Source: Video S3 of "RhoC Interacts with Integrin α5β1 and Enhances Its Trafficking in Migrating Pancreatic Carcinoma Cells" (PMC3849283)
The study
The authors express tagged forms of the small GTPase RhoC in human pancreatic ductal adenocarcinoma cell lines, or knock RhoC down, and test what this does to adhesion, spreading, migration, invasion and integrin behaviour.

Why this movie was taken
It is the vector control in a set of three time-lapse movies (parental Capan1, RhoC-overexpressing nRhoC, and nEV). The cells are nEV: Capan1 cells, which have relatively low endogenous RhoC, stably transfected with the control vector without RhoC cDNA. They were plated on a fibronectin-coated surface and imaged at 37°C in a humidified chamber on an Axiovert 200M microscope. Single panel, greyscale transmitted light with a relief look; no fluorescent marker is mentioned for this movie. The caption says the first two hours after plating were imaged, one image every 15 minutes, but the file has 33 frames, so the true frame interval is unsure. No clock or scale bar is visible in the first and last frames.

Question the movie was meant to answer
How do control-vector cells behave, in shape, attachment and position, during the period after plating on fibronectin?

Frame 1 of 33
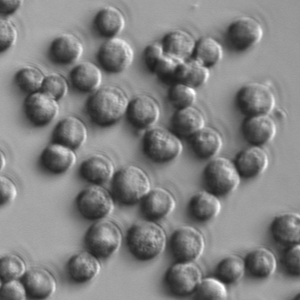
These are Capan1 pancreatic ductal adenocarcinoma cells carrying an empty vector, so RhoC stays at its relatively low endogenous level, and they have recently been put down on fibronectin. In other adherent cells, fibronectin is bound by integrins, chiefly α5β1 and αv types, which cluster and recruit talin, FAK and Src. Rac and Cdc42 then drive actin protrusion outward over the matrix, while Rho GTPases, through ROCK, formins and myosin II, set cortical tension and help adhesions mature. The balance between protrusion and contraction decides how fast a sphere flattens. This control gives the baseline against which extra RhoC can be judged.

At this moment the cells are still in their suspended form: nearly every one is a smooth, steep-sided ball, in which cortical tension outweighs adhesion. No lamella or broad flattened skirt extends onto the fibronectin in the close-up, so any integrin contact is probably confined to a small patch beneath each cell, which this view cannot resolve. Many cells touch in pairs, chains and one piled clump, either because they settled together, were incompletely dissociated, or are starting to adhere through cadherins, as epithelial cells do. Slightly oval outlines in a few may be early deformation, but one frame cannot show that.

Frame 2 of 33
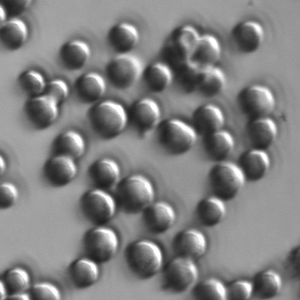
The cells are shifting across the fibronectin before they have spread. Nearly all remain steep-sided balls with no lamella, yet neighbours have moved by different amounts: the left-hand trio and right-hand column barely shifted, while a touching pair near the centre travelled about half a cell diameter together. Uneven movement argues against stage drift alone. Without a lamella on any cell, it is probably passive rolling or settling in medium currents on few, weak integrin bonds, although small contacts beneath the cells could be hidden.

The piled clump has rearranged and no longer joins the chain below it, and one round cell now sits apart at its edge, so some cell–cell contacts are loose. Pairs that moved together suggest others hold better, perhaps through early cadherin adhesion. The oval cell remains oval without flattening, so its shape is not yet evidence of spreading. The first surface activity appears in the lower cell of the bottom pair, which now has short bumps along one margin, probably small blebs or ruffles. Focus has changed, so smaller outlines and lost internal texture should not be read as contraction.

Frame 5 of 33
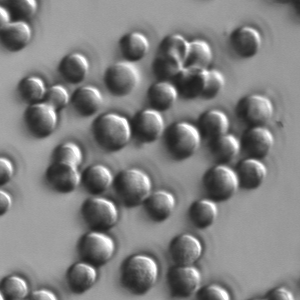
The cells are still weakly anchored spheres, and their contacts are changing faster than their grip on fibronectin. In the last step the large central cell and three cells around it jump sideways together, by about a third to a half of a cell diameter, while most of the field scarcely moves; the small neighbour right of the left-hand pair is carried up to that pair. The pair itself slides into partial overlap, one cell apparently lying over the other, which firm attachment of both would resist. On the right, two touching cells move together until they meet the column. These uneven steps, with no visible lamella, fit passive rolling and settling of loosely coupled cells better than crawling, though active pulling between cells cannot be excluded.

The oval cell is now rounder, so its earlier shape was not the start of spreading; it probably turned or relaxed under cortical tension. The bumps on the lower cell of the bottom pair fade, as short-lived blebs or ruffles would. The clump's cells stay grouped while changing places, with clearer seams that partly reflect focus. They may be held by early cadherin contacts that can still slide, but mere crowding would look similar.

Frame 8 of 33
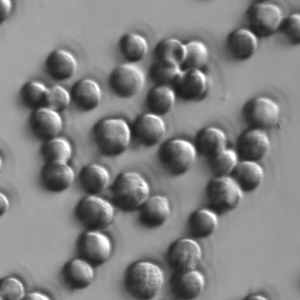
More cells are beginning to work their surfaces, although none has spread. The large central cell, smooth-edged before, becomes rough, briefly carries short projections on its upper margin, then shows ridges and small bumps along another side. The large cell just below and to its left briefly raises a lobed, bumpy flank. The large cell below the right-hand pair also roughens and stays rough, and the central cell's smaller neighbour turns uneven at its free edge. Smooth cells close by make focus alone an unlikely cause. These are probably actin ruffles or small blebs, the first driven by Rac-type polymerization and the second by myosin pressure on a weakly held membrane; this view cannot separate them. In other cells such activity often precedes spreading, but here no lamella follows yet.

Grip on fibronectin still looks weak: the left pair slips slightly apart while still overlapping, loses its right-hand neighbour and meets the trio, while cells in the clump overlap more deeply. Cell–cell contacts thus remain rearrangeable, and a new group enters the field already joined.

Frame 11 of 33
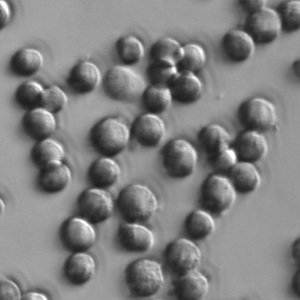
The round cell beside the clump is changing in a way that looks more like damage than spreading. It keeps its outline until late in the interval, then broadens toward the clump while its already soft relief becomes shallower. Integrin-anchored actin protrusion would be expected to push out a thin skirt or an angular edge, and none is resolved; the rounded, fading outline better fits swelling or loss of dense contents. One frame of widening is provisional, so low, early spreading is not excluded.

Surface activity recruits more cells and stays short-lived. The large cell below the right-hand pair puts out projections on its lower margin that are gone by the end, while the central cell's smaller neighbour bulges at its free edge, then widens with a sharp crease across it. Such turnover suits blebs or ruffles that fail to find lasting anchorage; the crease is probably a fold or bulge boundary, though a furrow is possible.

Most cells still slip on fibronectin: that neighbour swings beneath the central cell without separating, and the lone upper-left cell suddenly shifts about a diameter.

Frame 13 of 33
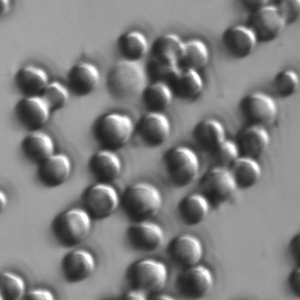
The cells are still not gaining lasting grip on fibronectin. The pale cell beside the clump is round again but about a fifth wider than at frame 10, and its relief keeps weakening. Widening as a faint, smooth-edged circle, with no lamella, points to swelling or damage more than to anchored spreading. In the left-hand group five cells now stand where six were: the lone upper-left cell and the trio's outer cell are replaced by one cell, elongated at first and then round. Probably one drifted away or settled over the other, but identities are uncertain across this jump.

Surface activity continues. The large cell below the right-hand pair again has a ragged lower margin with short projections, now in two successive frames, and is the best candidate for probing the matrix, though blebbing would look similar. A large cell left of centre gains a rounded bulge on its upper margin, probably a myosin-driven bleb. The central cell's smaller neighbour stays oval and shows no deepening furrow, which weakens the division alternative, although softer focus could hide a shallow crease.

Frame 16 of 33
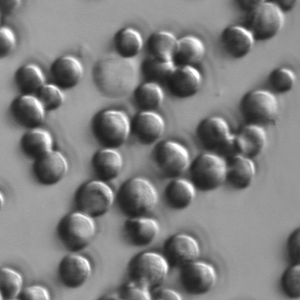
Most cells are still failing to convert surface activity into spreading on fibronectin. The large cell below the right-hand pair loses its ragged lower margin by the next frame and stays smooth as it moves up against its neighbours, so I no longer rank it as the best candidate for matrix probing; its projections were transient, like blebs or unanchored ruffles. The bulge left of centre also flattens into a low crescent along that cell's edge, consistent with bleb retraction, though rotation could contribute.

The pale cell beside the clump broadens further and loses much of its remaining relief, yet shifts with nearby round cells. This supports damage: probably swelling and loss of dense contents after membrane failure, although low, isotropic spreading is not excluded.

The right-hand cells draw closer around a small cell, which becomes partly hidden, while the round cell between the trio and the pale cell moves about half a diameter to meet the trio. Passive crowding or early cadherin adhesion could explain both; strong matrix anchorage is not evident.

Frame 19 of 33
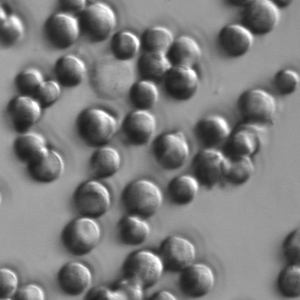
More cells now deform their surfaces, still without visible spreading on fibronectin. The large cell below the right-hand pair roughens again and ends with short projections along its lower margin, so its earlier smoothing was only a pause. Repeated rounds that leave no lamella behind fit cycles of blebbing better than productive probing of the matrix. The cell just left of it gains an irregular, peaked upper edge, and a left-chain cell bulges downward at the end. The large cell below the pale one becomes progressively angular on its right side while moving left, opening a gap from its neighbour. Local myosin-driven blebbing or actin ruffling could produce these shapes, but no lamella shows that integrin contacts are stabilizing protrusions.

In the right-hand group, the partly hidden small cell comes to overlap its ring-like neighbour, so contacts there still slide. The pale cell stays broad, faint and passive, which favours damage over spreading. New cells arriving from the top, already grouped, again suggest drift rather than crawling.

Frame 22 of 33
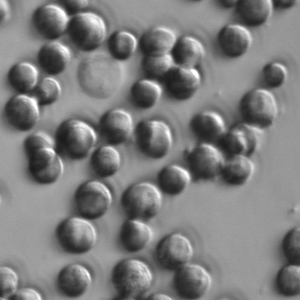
Cells on the fibronectin are still sliding more than gripping. The large cell below the pale one, its neighbour and the peaked cell beyond them shift the same way, mostly in one abrupt step, while the small round cell beneath barely moves. The large cell ends against the overlapping left pair. With no leading lamella, this fits passive displacement on few integrin bonds, perhaps with some cell–cell coupling, better than crawling.

Surface remodelling remains vigorous but brief. The large cell in the right-hand group becomes strongly knobbly, then rounder, keeping only short projections at its margin; this leans toward myosin-driven blebbing over matrix probing. The peaked cell loses its point and gains a lengthwise crease, probably a fold or broad bulge. The left-chain bulge disappears.

The pale cell becomes a cleaner, faint disc and drifts without widening appreciably, further favouring a swollen, damaged cell over an anchored, spreading one.

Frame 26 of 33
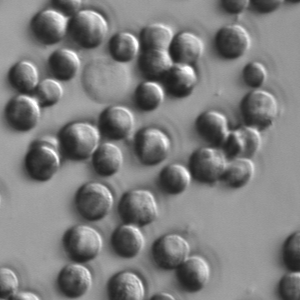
Surface activity intensifies without improving grip on fibronectin. The large central cell, which first roughened by frame 8, roughens abruptly again, with fine projections on its upper free margin and a ridge or cleft on its flank. It ends smoother but squared off at one corner. The right-hand cell's side projections fade, return and fade again, leaving a rounded bump on its surface. Such recurrent remodelling fits myosin-driven blebbing, though actin ruffles could contribute; no lamella follows.

The creased cell keeps its fold, but the crease softens without pinching inward, so cytokinesis remains unlikely. In the right-hand group, the upper cell draws out toward its overlapping neighbour, rounds up, then tapers toward it again. This suggests a deformable, intermittently strained contact, perhaps cadherin-based, although rotation could mimic it.

The left pair overlaps almost completely, then slips slightly apart, and the round cell between the trio and the pale disc moves toward the disc, which stays faint. Weak matrix anchorage still fits best.

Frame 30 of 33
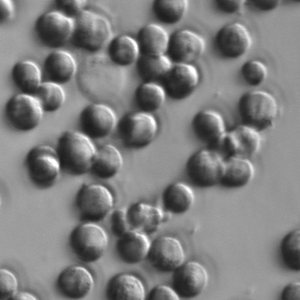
One cell on the fibronectin now breaks up rather than spreading. The large, squared-off central cell stays whole and rough until the last step, then abruptly becomes a cluster of knobby lobes, with one lobe apparently separate and small fragments reaching toward the round cell beside it. This is most likely apoptosis: in other cells, caspase-cleaved ROCK1 drives myosin contraction and extensive blebbing [PMC8087448], and the cell may break into apoptotic bodies. Necrotic swelling fits less well because the lobes remain sharply contrasted, unlike the faint pale disc, but without a death marker this is inference. Its recent roughening may therefore have been early stress or death, although the right-hand cell became equally knobbly and rounded up again.

Its left-hand neighbour sprouts short marginal projections, then keeps one prominent point, while the large cell in the central group elongates with a small peak. Neither forms a lamella, so these may be blebs or unanchored protrusions. A cell above the pale disc begins to lose its crisp edge while the cell beside it stays sharp, perhaps the start of swelling or membrane failure. Neighbours still shift and the left pair still slides, keeping weak matrix grip the best reading.

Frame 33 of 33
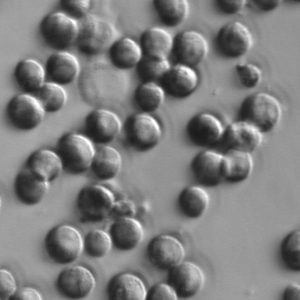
The cells end the movie still round and poorly anchored, and damage is now visible in several of them. The fragmenting cell's remains scatter and come to lie against its upper neighbour, while the separate lobe becomes a smooth ball about two-thirds as wide as the original cell. No such body lay in this gap before the break-up, so it is probably a sealed apoptotic body, although a small cell hidden beneath the dying one is possible. The upper neighbour turns dark and ragged in the last frame, from its own blebbing or from overlying debris.

The small lone cell on the upper right shrinks, then becomes knobbly with a projecting bleb, fitting early apoptosis. The cell above the pale disc keeps fading and loses its sharp edge while neighbours stay crisp, probably through swelling or membrane failure.

The left pair slides from near-complete overlap to a narrow contact, and cells around the debris part. No cell has formed a lasting lamella. Weak integrin anchorage remains likely, but this control alone cannot attribute it to low RhoC.

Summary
Spreading on fibronectin requires integrin contacts to anchor actin protrusions strongly enough to overcome cortical tension. In these control Capan1 cells, that transition did not visibly occur. Times are frame numbers because the interval is uncertain.

At frame 1 the cells were steep-sided spheres, alone or in touching groups. From frames 2 to 5 they shifted unevenly, sometimes several together, probably rolling on few bonds, while contacts changed partners. One cell showed short bumps at frames 2–3; by frame 8 more surfaces had roughened, probably by blebbing or ruffling, which came and went through frame 30 without producing a lamella. The cell beside the clump began to widen and fade at frame 11. By frame 22 it was a faint, drifting disc about a third wider than at frame 10, and it was nearly half wider by frame 33, more likely swollen and damaged than spread.

At frame 30 the large central cell, which had roughened on and off since about frame 7, broke into lobes, probably by apoptosis. By frame 33 its debris had scattered, a small lone cell was knobbly, and a cell above the disc had faded. Most others remained round, still touching and sliding.

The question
Control cells stay rounded: frames 1, 8, 16, 22 and 33 show no lasting lamella, and surface projections are transient. In position, they make small, uneven shifts and rearrange within groups, without directed crawling; the left pair repeatedly slides between overlap and narrow contact. Attachment is therefore probably weak, but this is inferred, since contacts beneath the cells are invisible and no wash tested adhesion. The uncertain interval prevents rates, and late damage means poor health could contribute.

The companion movies show what spreading would look like. In the nRhoC movie, a large round cell flattens into an angular sheet by frame 18, roughly twice as long as its round diameter, and others follow; no nEV cell does this. Parental Capan1 cells also stay round in the frames compared. This fits an effect of extra RhoC rather than of the vector, but each condition is one field, and many nRhoC cells also stay round.

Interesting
1. Cells seem to fail in two ways: one becomes a faint, swollen disc (frames 11–33), another fragments (frames 30–33). This could mean membrane rupture and apoptosis, perhaps anoikis-like from poor anchorage, or damage from handling or light. Faint, pale cells also appear in both companion movies, so this is not peculiar to the vector line. Confidence is moderate for death, low for its cause. Propidium iodide with a caspase-3/7 reporter, caspase inhibition and unilluminated controls would test it.

2. Recurrent blebbing may itself reflect poor anchorage. In freshly plated human embryonic stem cells, dynamic blebbing is distinct from apoptotic blebbing, limits attachment, and stops on recombinant laminin [PMC6414319]. Here one cell that blebbed repeatedly fragmented, while another recovered its round shape. Confidence is low. Myosin II inhibition, denser fibronectin and a caspase reporter would separate the two.

3. Some partners indent or overlap each other: the ring-like cell (frames 16–22) and the lower right-hand pair (frame 33). This could be attempted entosis, a cell-in-cell invasion that follows detachment and depends on cadherin and Rho–ROCK [PMC12524069], but simple stacking is likelier, and the left pair separated again. Confidence is low. Two-colour membrane labelling with confocal stacks, with and without ROCK inhibition, would distinguish them.

